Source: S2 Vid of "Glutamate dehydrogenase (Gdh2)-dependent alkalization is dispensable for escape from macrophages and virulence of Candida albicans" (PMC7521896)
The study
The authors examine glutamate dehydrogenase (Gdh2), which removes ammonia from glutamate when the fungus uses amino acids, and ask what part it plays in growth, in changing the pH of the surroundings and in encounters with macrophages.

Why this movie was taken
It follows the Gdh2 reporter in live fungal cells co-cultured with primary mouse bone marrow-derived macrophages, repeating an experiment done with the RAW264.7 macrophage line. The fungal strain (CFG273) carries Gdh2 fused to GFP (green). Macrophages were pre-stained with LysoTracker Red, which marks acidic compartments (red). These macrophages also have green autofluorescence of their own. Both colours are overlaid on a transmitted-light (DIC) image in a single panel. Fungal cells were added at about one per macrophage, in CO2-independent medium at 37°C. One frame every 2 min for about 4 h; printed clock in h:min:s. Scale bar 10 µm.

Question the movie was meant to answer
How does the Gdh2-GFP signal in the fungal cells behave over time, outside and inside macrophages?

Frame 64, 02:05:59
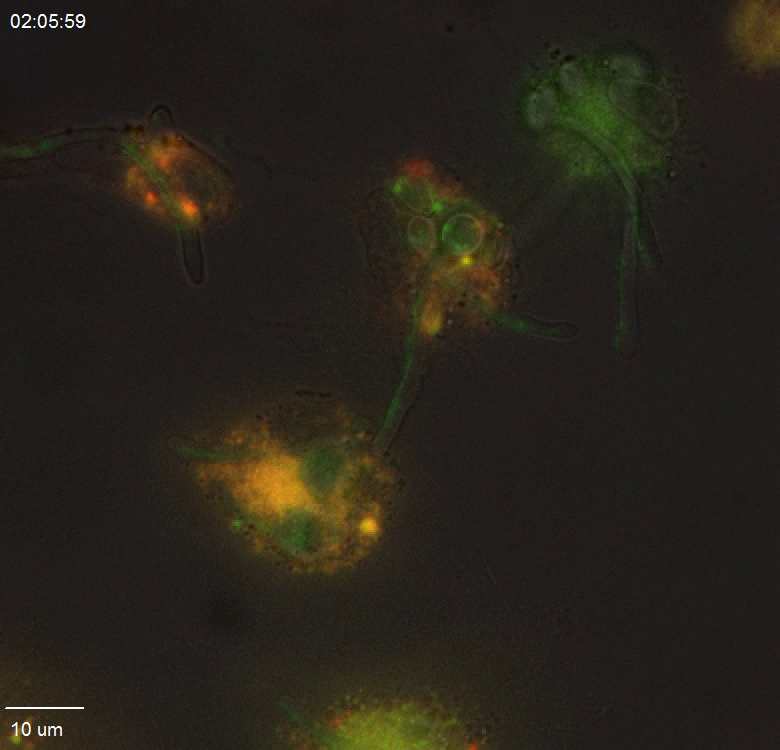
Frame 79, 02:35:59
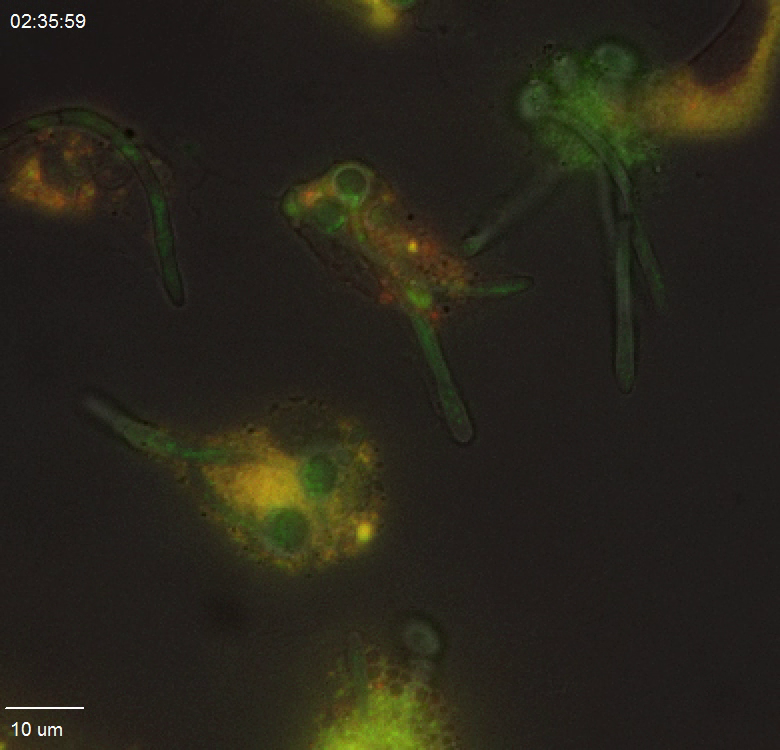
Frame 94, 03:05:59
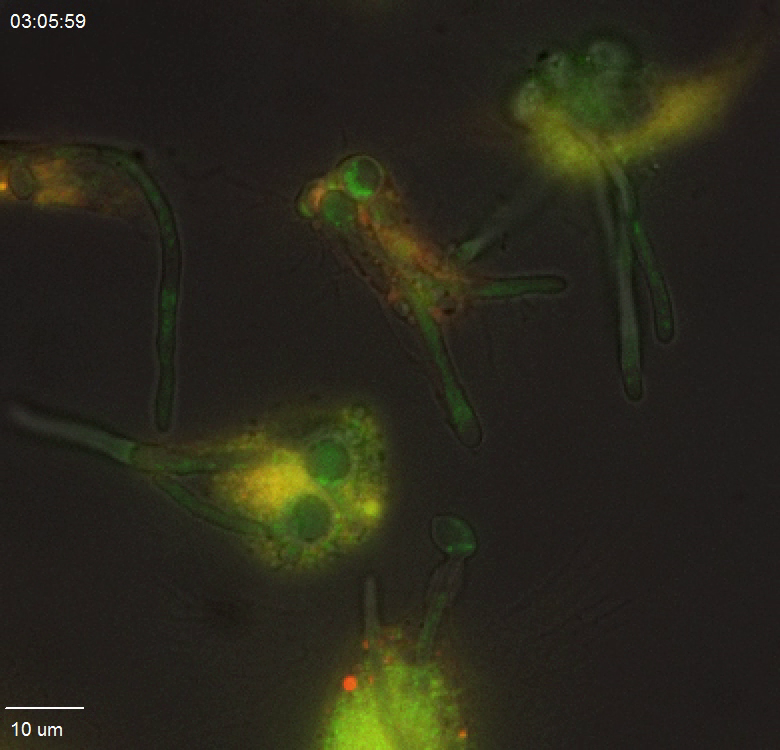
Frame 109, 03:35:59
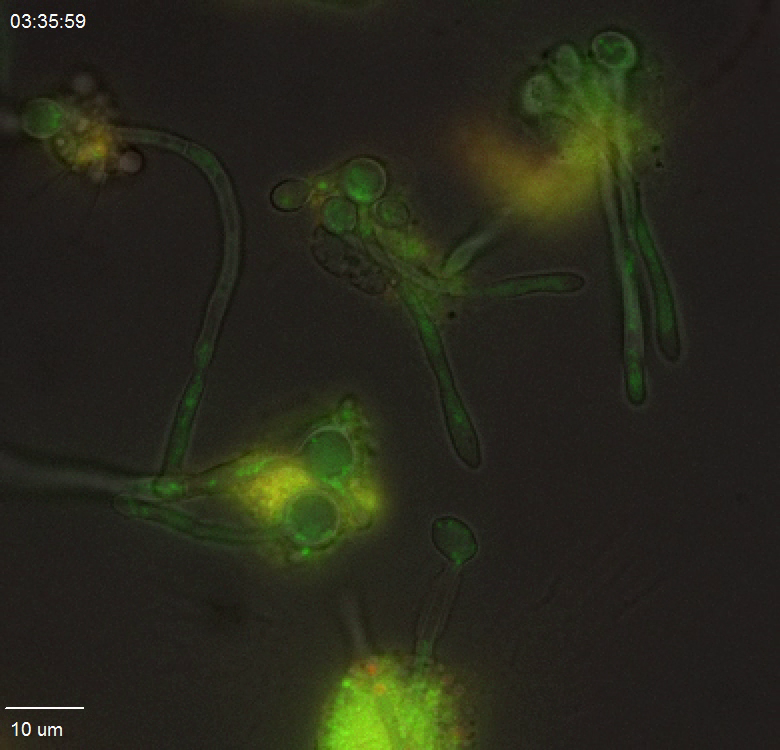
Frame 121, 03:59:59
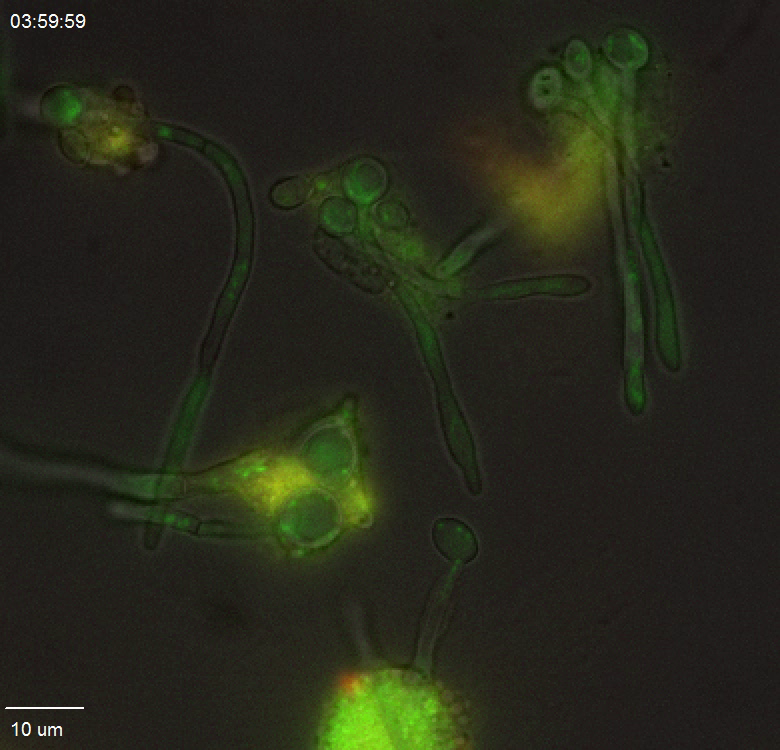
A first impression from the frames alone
A red LysoTracker body is replaced by a green spot at the same place. A compact, strongly LysoTracker-labelled body persists next to the hyphae through frame 103. By frame 107 a compact GFP-channel spot occupies essentially the same position, and it remains at frame 109. No fungal outline matches it. LysoTracker Red can photoconvert to a green-emitting product under illumination. Alternatives are acid loss unmasking autofluorescence, or one granule replacing another. This is a compact test of whether some GFP-channel signal in this movie is converted dye rather than Gdh2 or native host autofluorescence.

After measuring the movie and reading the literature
Red acid-dye spot turns green within two minutes
In one macrophage containing a fungus, one of four tracked spots of a red acid-seeking dye lost its red between two frames two minutes apart and a smaller green spot appeared at the same place for a few minutes; the cause was not tested.

What is missing comes first: no pH reading, unclipped channel, or stained GFP-free control exists in these files, so the cause is untested. The colour change itself is real, but it is one event, in one of four tracked red bodies, in one cell of one movie.

At the edge of the lower macrophage a round LysoTracker-bright body is steady, though display-clipped, through frame 106. In frame 107, two minutes later, its red is nearly gone and a smaller bright green spot lies 0.18 um from the red centre. It is detected for three frames and is the only compact green spot found in that cell in frames 85-121. Sharpness and the neighbours are unchanged across the switch. Its disappearance at frame 110 is less certain, because the neighbours vanish then too.

The reader's lead, light turning red dye green, is not supported as a simple account. Light dose is gradual and shared, yet one body changed at once, and three others lost much of their red without clear green gain. Those faded more slowly, so they are imperfect controls. Bulk green in stained fungus-free S1 pixels hardly moved (34 to 37), but my mask excluded bright-green areas and would have missed a new spot.

The best reading, at about even odds, is that one vesicle leaked, ruptured or opened to the surface: the acid-held dye escaped and green content already inside became brighter. Infected macrophages do show abrupt pH flashes, and LysoTracker is lost on permeabilisation. Evidence within S2 is divided. A lobed compartment in another macrophage lost red twice: green rose once (94 to 123) and did not the other time (122 to 114), and returning red did not hide the green. A faint green excess before the switch is weak support, since body D had a larger one that fell with its red. The smaller green area leaves room for two separate bodies (about 22%).

In S1, the brightest phagosome's green ring fell from 130 to 58 in one 1.5-min step, but red fell too, so it is no repeat. S3 and S6 lack the needed channels.

The passages read in the paper and two reviewer letters do not describe this event. Fig 4B comes from S1; Fig 4C is a separate RFP-normalised assay and is not challenged. The value is modest: one documented green spot with no fungal outline, and a reason to run stained GFP-free controls with unclipped channels.

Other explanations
1. Two different bodies, one replacing the other: about 22%. FOR: green area under half of the red area. AGAINST: 0.18 um match, same 2-min interval, no other compact green spot detected in the cell.
2. Light converts the red dye directly into the green product in this step (the reader's lead): about 13%. FOR: conversion of LysoTracker Red is recalled from the literature (not found in the searches); in the bottom macrophage green rose 92 to 175 from frames 21 to 121 while red went 128 to 106 (the cell also moved in the frame). AGAINST: light dose is gradual and shared by the cell, yet one body switched at once; B (121 to about 47), C (121 to 45) and D (107 to 12) lost much of their red with no clear green gain. Those three faded more gradually, so they do not test abrupt loss. S1 fungus-free LysoTracker pixels kept red 97 to 96 and green 34 to 37 (background 27 to 28) over 121 exposures, but my mask removed bright-green areas as 'fungus', so it would also have removed a new green spot, and the cell line and possibly light dose differ: this is a bulk test only. Converted dye could also be the hidden green content in the best explanation.
3. Focus change: about 3%. AGAINST: unchanged sharpness and neighbours at 106-107.
4. Fungal Gdh2-GFP debris brightening on neutralisation is a version of the best explanation, not separately supported; no fungal outline is at the spot.
5. Unknown: about 12%.

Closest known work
Nearest opened: PMC6134096 (passages). Candida phagosomes show rapid transient pH changes ('pH flashes') and lose sulforhodamine B on rupture. Same: abrupt, sometimes reversible loss of acid or dye in infected macrophages. Different: hypha-containing phagosomes with measured pH, and no green spot replacing LysoTracker in the passages read. Left as new: one compact vesicle, with no fungal outline, whose red is replaced by green.
PMC7254985 (passages): LysoTracker Red lost on chloroquine, permeabilisation or bleaching; no fungus, no green gain in the passages read.
PMC10581180 (passages): ESCRT and Cx43 at Candida phagosomes; no such colour switch in the passages read.
PMC8755444 (abstract opening only): lysosome exocytosis repair in epithelial cells invaded by Candida; a lead for the surface-fusion variant.
Photoconversion of LysoTracker Red to a green molecule: recalled, not found in the searches, so a lead and not a test.

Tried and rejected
- Automated red-down/green-up search in S2: 7 hits against 3 reverse, but about 400 'both down' and 400 'both up' hits show how often moving cells create steps, so no rate is claimed.
- Same search in S1: 1 small hit at the flashing phagosome (frames 31-32, red -17, green +37) and 2 small reverse hits (34-35, 40-41). The clock swamped the single-channel list and output was cut off in it; both two-channel lists came out before that, but single-channel changes after about frame 48 were not seen.
- S1 phagosome flash: ring green 59, 139, 130, 58 and ring red 78, 95, 93, 78 at frames 30, 33, 34, 35. Red and green rose and fell together: against a reciprocal switch, not counted as a repeat.
- S2 yeast flashes (frames 4-9, 11-13): red at the bright-green pixels was mixed, with no clear reciprocal pattern.
- Lobe in the roaming macrophage: red loss with green gain at 44-45 but not at 37-38.
- Green bead, frames 39-49: green first (120 red/197 green), then yellow (206/225 at 44), the opposite order.
- S3 and S6: unsuitable channels.

